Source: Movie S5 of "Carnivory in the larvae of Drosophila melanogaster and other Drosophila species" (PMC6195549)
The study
The author places foods of animal origin (meat, egg, shellfish, fish), foods of plant origin, and yeast-containing media in culture vials, and tests how adults and larvae of several Drosophila species behave, lay eggs and develop on them.

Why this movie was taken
It belongs to the part that extends the tests from D. melanogaster to other species. It shows Drosophila simulans larvae with beef placed on cornmeal medium (which contains cornmeal, sucrose, agar and dry yeast). In the combined-diet tests the animal-food patch weighed 0.8 g; stocks were raised at 25 °C. No fluorescent marker or stain is described; the colours are those seen by the camera. Single view, recorded with a compact camera on a stereo microscope eyepiece and edited afterwards; it opens with a text title card. Many frames are repeats (about 407 distinct of 906). Larval age, time on the food, playback speed and scale are not stated.

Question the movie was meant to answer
How do D. simulans larvae behave on and around beef when it is placed on cornmeal medium?

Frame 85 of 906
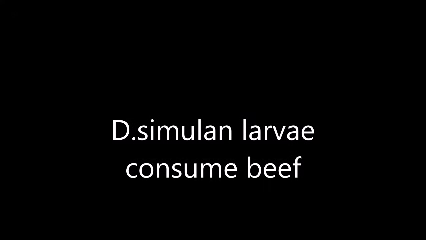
The system is the feeding larva of Drosophila simulans, a close relative of D. melanogaster, given beef on a cornmeal medium that already offers sugar, starch and dry yeast. In Drosophila larvae generally, smell and taste organs on the head guide the animal to food. Rhythmic muscle contractions then extend and retract the sclerotised mouth hooks, which rake and loosen the substrate, while pharyngeal muscles pump the slurry into the gut. Peristaltic waves along the body wall drive crawling and burrowing, and the posterior spiracles stay at the surface so the tracheae can take in air while the head is buried. Larvae need protein to grow, and in the wild they are thought to get much of it from yeasts and other microbes. Beef muscle is a dense alternative, but tough for mouthparts suited to soft, wet food, so microbial decay or secreted enzymes could help soften it.

The experiment asks whether larvae with both foods available gather on the beef and work it with their mouth hooks, or only pass over it. No animal is visible yet: this frame is a title card stating that the larvae "consume beef", which is the author's claim, still to be tested against their behaviour.

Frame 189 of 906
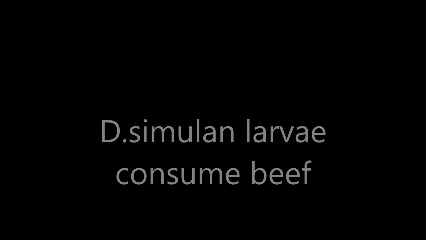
The larvae have still not appeared, so this interval says nothing about how D. simulans behaves on beef: the title card only fades, and no food or animal is in view. The claim that they consume it remains untested.

When they do appear, presence on the meat alone would be weak evidence, because Drosophila larvae also crawl across food, and may gather where it is moist or where others have already loosened it. Stronger evidence would be heads held against or buried in the muscle with repeated mouth-hook strokes, tails left at the surface for breathing, and meat that frays or shifts under them. Even then, larvae could be taking juice or microbes growing on the beef rather than the muscle itself. Swallowing would be best supported by meat-coloured material in the gut, if the body wall is clear enough to show it.

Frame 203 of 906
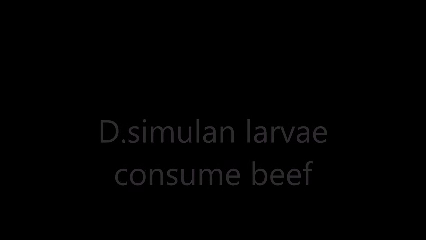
The D. simulans larvae and the beef are still out of view, since only the title card is fading, so this interval neither supports nor weakens the claim that they eat the meat.

One point will matter once they appear. Because the cornmeal beneath already supplies sugar and yeast, larvae that stay on the beef would be there despite an easier food close by, which would argue against simple lack of choice. It would not by itself show preference: larval age, time on the food and how the animals first reached the meat are not stated, and larvae that hatched on or beside it might simply have stayed. Yeast or bacteria spreading from the medium onto the moist meat could also hold them there. How many larvae feed on each food, if both are in view, would help separate these possibilities.

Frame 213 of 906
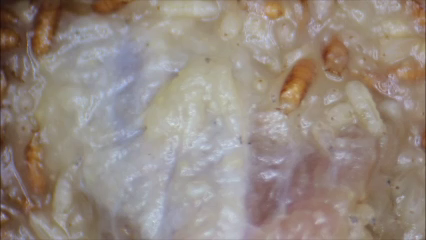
D. simulans is present around the beef at two stages: pale, soft-bodied larvae lie in wet material along its edges, beside tanned, barrel-shaped bodies that are almost certainly puparia. In Drosophila, a pulse of the steroid hormone ecdysone ends larval life, and the last larval cuticle shortens, hardens and tans into the puparium, so those animals have stopped eating. At 25 °C, D. melanogaster needs about five days from egg to puparium, so this culture is probably at least that old, unless older larvae were added. Some animals therefore grew enough to pupate, but cornmeal and yeast could have fed them as easily as beef.

The meat still shows pink muscle beside a pale, wet sheet that could be connective tissue, fat, microbial film or surface muscle being broken down. This first view shows larvae at the meat, but not yet mouth-hook strokes or swallowing, so feeding remains untested.

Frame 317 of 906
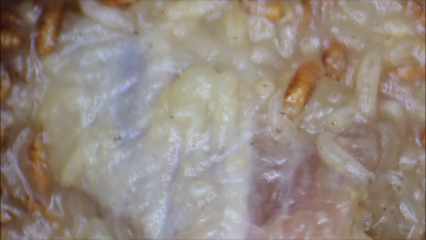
The larvae are moving on and into the meat, while the tanned bodies do not crawl, as expected of puparia; the one beside the muscle is only nudged slightly while larvae push past. One larva slides out of the wet margin and crosses a corner of the exposed muscle, narrow end first, until its head reaches the far edge, where other dark mouthparts already lie. Waves of body-wall contraction probably drive this, and the crossing itself looks more like travel than a meal.

Others fit feeding better. A slender, almost transparent larva, probably a younger instar, emerges beside the puparium and brings its dark mouthparts to the muscle's border. They advance, draw back by about a tenth of a body length and advance again, a cycle shared by raking and crawling. Near it, a rounded pale end with a brown spot is probably a tail with spiracles at the surface, its head buried.

The pale sheet shifts into tube-like ridges, and a larva at its edge slips partly under it. Larvae are probably working beneath a membrane, perhaps connective tissue, where loosened, moist meat would be easier to rake. Swallowing is still not visible.

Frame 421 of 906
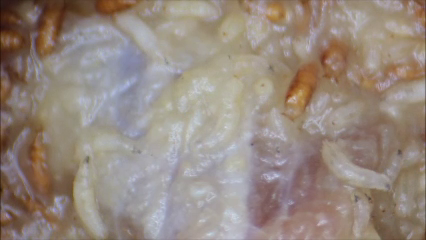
The larvae are now working the beef's edges with their heads, which fits feeding better than mere travel. At the far corner of the muscle, a slender larva keeps its rear in place while its paired dark mouth hooks touch a pale yellow speck, perhaps fat or connective tissue, pull away and touch it again. The larva that crossed the muscle holds its rear almost still beside it, its front shortening, bending and reaching out again.

The transparent larva beside the puparium moves its mouthparts nearly half a body length onto the muscle, with two small pull-backs on the way. This fits raking as it advances, but the same body-wall cycle serves crawling.

On the opposite side, a larva climbs onto the pale sheet, its head alternately thinning to a point and drawing back blunt. Another comes out through the sheet, dark mouthparts leading and its segmented body forming a ridge, so some of the "tube-like ridges" are probably larvae in or under wet film. The rounded tail near the puparium barely moves, as expected of a buried animal breathing at the surface.

Swallowing remains unresolved, so muscle, juice or microbes could be the food.

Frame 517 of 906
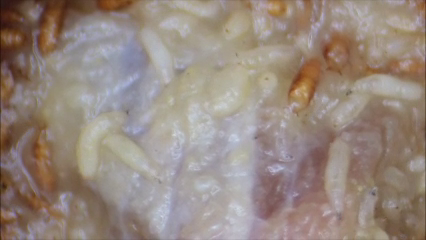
Some larvae now keep their mouthparts in one place, while others relocate across the wet surface. At the muscle's far corner, a slender larva holds its hooks against the pale yellow speck, then turns them aside. The larva that crossed the muscle works its head alongside, curls its front back onto the muscle, releases its anchored tail and straightens. The speck is still there when both heads have left it, so no removal is seen.

The transparent larva offers the steadier case: its mouthparts reach a wet fold on the muscle and stay within about a tenth of a body length of it while its body draws up behind. This suits raking or sucking juice, although probing would look similar.

On the pale sheet, one larva turns its dark-tipped head and works its body further out of the film, while its neighbour extends over that larva's rear and bends its head around. This fits peristaltic crawling with steering by uneven contraction of the front body-wall muscles; in Drosophila generally, such head sweeps compare smell and taste cues from side to side. Under the sheet, ridges give way to rounded bulges, probably larvae moving beneath it. Swallowing is not seen.

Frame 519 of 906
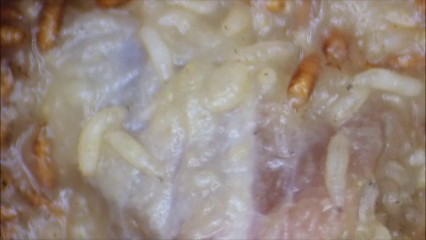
The larvae make only small adjustments in this very brief interval, with no new crawl or clear meal. The whole culture shifts and starts to turn together, as if the vial or camera had been knocked, so most of the apparent displacement is not the animals' own.

The transparent larva on the muscle has its head bent sideways and its dark mouthparts reach slightly farther out. That fits side-to-side probing, and one such reach cannot be called a raking stroke. On the pale sheet, the curled larva keeps its rear in place and its mouthparts turned away from its neighbour, so it is probably pausing within a turn. Beside the puparium, the arched larva keeps its dark-tipped front against wet material next to another larva. That contact would suit feeding, but the interval is too short to show repeated strokes. Swallowing remains unseen, so the case for eating beef is no stronger.

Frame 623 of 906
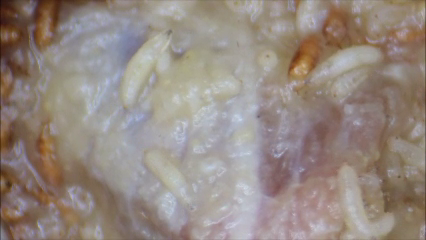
The larvae divide between crawling, burrowing and staying at one place. The clearest stay is on the muscle: the transparent larva holds its dark mouthparts against the edge of the wet fold, swinging them only slightly sideways, while the fold swells ahead of them. The mouthparts then reappear beneath the fold. The larva is probably loosening and pushing under a wet film or membrane; this is a good feeding posture, though intake is not visible. Two parallel lines showing through its back are almost certainly the main tracheal trunks, which carry air forward from the posterior spiracles.

On the pale sheet, the curled larva straightens and moves steadily toward the upper border, dark mouthparts leading, while its former neighbour crawls the opposite way. At the upper border, a larva loses most of its exposed length head first, probably burrowing under the film, where moist, loosened material is within reach.

Beside the puparium, the arched larva advances slowly, its front shortening and reaching out again against wet material. The larva beneath it hardly moves; small brown spots on its exposed end may be posterior spiracles, which would mean its head is buried. The larva that crossed the muscle creeps to the lower edge, among others.

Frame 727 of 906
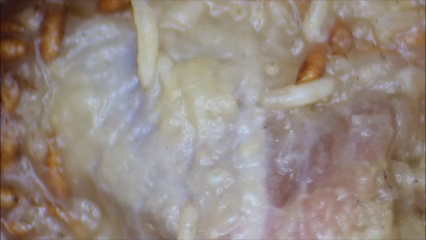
The larvae are splitting between travel and work on the meat. The best feeding candidate is the transparent larva on the muscle. Its mouthparts pass under the wet fold and probe over darker muscle, shifting forward and back with a net gain of about a third of a body length, then draw back as its front shortens and curls. Its tail follows slowly. Repeated reach and withdrawal over one patch fits raking better than simple crossing, but no muscle visibly frays and swallowing remains unseen.

The larva by the puparium stops probing there and crawls forward along the muscle border, its narrow front reaching the seam with the pale sheet. The larva beneath it creeps the opposite way through the film with its brown-spotted end trailing, which supports reading those spots as posterior spiracles. On the sheet, one larva keeps its rear nearly in place while its front stretches past the upper border, curls back, then stretches out in another direction. That suits head-casting (side-to-side sampling) better than feeding. Two others crawl out of view. At the muscle's far edge, dark marks that are probably mouth hooks also shift about.

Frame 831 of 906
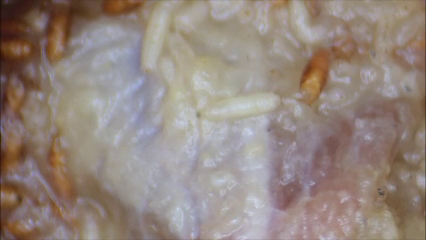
The larvae show both patch work and travel. On the muscle, the transparent larva bends sharply and brings its head to a pale strand in the meat, keeps it there for about half the interval with small movements of the mouthparts, then swings back over the darker muscle and shortens. Its rear moves little, so this looks like working several sites from one anchor, though intake is not visible.

The larva that had been probing beside the puparium is clearly travelling. It crosses the seam and advances nearly a body length onto the pale sheet without a clear halt, its dark mouthparts touching and spreading against the spotted rear of another larva on the way. A wet strand forms between its tail and the puparium.

The rounded, brown-spotted end beside the puparium shrinks until little but the spot shows. The body has probably moved deeper while the spiracles stay at or just below the surface; in D. melanogaster, larvae digging head down keep their spiracles at the air, and full dives last up to a couple of hundred seconds (PMC5584988). At the upper border, a dark-tipped head pushes out through the film beside a buried tail, sweeping as it extends. Swallowing remains unseen.

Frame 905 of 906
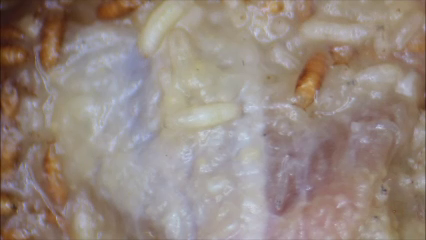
The larvae end the clip still mixing travel with work in the wet film. The transparent larva stretches forward again, carrying its mouthparts about two-fifths of a body length over the darker muscle while its tail follows by less, so it finishes extended over a new patch. Muscle shows through its body, but no coloured gut contents can be told apart.

The larva on the pale sheet draws its rear forward about half a body length, then its dark mouthparts fade from view as its front end merges with the film. It is probably pressing its head in, though retraction would look similar. The strand joining its tail to the puparium persists and lengthens as it crawls, which suggests a viscous coating, perhaps meat juice, loosened tissue or microbial slime.

At the upper border, the larva that had pushed its head through the film draws its mouthparts out of sight, leaving a smooth rounded end, while a neighbour pulls its rear away from the sheet. Above the puparium, a larva swings round and stretches out along the surface, and another body emerges beside it. Overall, D. simulans larvae remain active on and within the beef, and some work repeatedly at the muscle, so feeding is likely, but swallowing and tissue loss are never resolved.

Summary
A *Drosophila* larva finds food with taste and smell organs on its head, rakes it with mouth hooks, pumps the slurry inward, crawls by body-wall peristalsis and breathes mainly through posterior spiracles kept at the surface. Playback speed is unstated, so times are frame numbers.

After the title card, frame 213 shows larvae at the edges of moist beef, beside tanned bodies that are almost certainly puparia. By 317 one larva had crossed a corner of the muscle, others were moving in or under the pale sheet, and a slender, almost transparent larva had reached the muscle's border beside a puparium. This larva is the clearest story in the clip: with small pull-backs its mouthparts moved onto the muscle (421), stayed at a wet fold (about 445 to 605), passed beneath it (623), probed darker muscle (to 727), swung to a pale strand and back (to 831) and stretched to a new patch (905), about 1.6 body lengths from where they began near 289. At the muscle's far corner, another larva's hooks touched, left and returned to a yellow speck (about 399 to 437). Elsewhere larvae crawled, swept their heads or burrowed. The whole view turned by about five degrees from about 500 onward, which is not animal behaviour. The puparium beside the muscle was nudged a little but did not crawl, and the muscle did not visibly shrink.

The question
The movie answers partly. *D. simulans* larvae remain active on, around and probably within the beef: they cross it, probe its edges and seams, and burrow in or under its wet film. Repeated reach and withdrawal of the mouthparts at the same patch of muscle, seen in at least two animals, is the best evidence for feeding. Crawling and probing use similar movements, and no frame resolves swallowing, coloured gut contents or tissue loss, so the title's "consume" is likely but not demonstrated. Juice or microbes could be the food. In other work, nutritionally stressed *D. melanogaster* larvae ate animal carcasses (PMC4585850). Preference cannot be judged, because larvae feeding on cornmeal alone are not compared.

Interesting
1. The puparia lie in the wet surroundings, with none clearly on the open meat (213 to 905). Larvae may leave the meat's surface to pupate but stay close by; on wild prickly pear without a competitor, about half of *D. simulans* pupated inside the fruit and most others on the ground below (PMC3380841). I am moderately sure of the pattern, less of its cause. Mapping pupation around beef, and around an inert moist block, would test it.

2. Larvae of different sizes share the meat with puparia: the transparent larva is roughly 60% as long and about half as wide as the large ones. Ages are probably mixed, so some large crawlers may be wandering third instars that have stopped eating, while smaller animals still feed. My confidence is low to moderate. Dyed food would show whose guts are filling or emptying, and glue-protein reporters in the salivary glands would help stage the large ones.

3. A viscous strand links a larva to a puparium (831, 905), and larvae move within wet film. Larval enzymes, microbes and burrowing may together liquefy the meat, helping neighbours feed. *D. melanogaster* larvae digest food externally with secreted amylase (PMC3742157) and start burrowing sooner in groups, although *D. simulans* aggregates less (PMC3989340). Whether secreted enzymes soften beef here is a guess; puparial glue or meat juice could also explain the strand. Comparing germ-free and microbe-bearing larvae at several densities, with protein breakdown measured, would separate these causes.

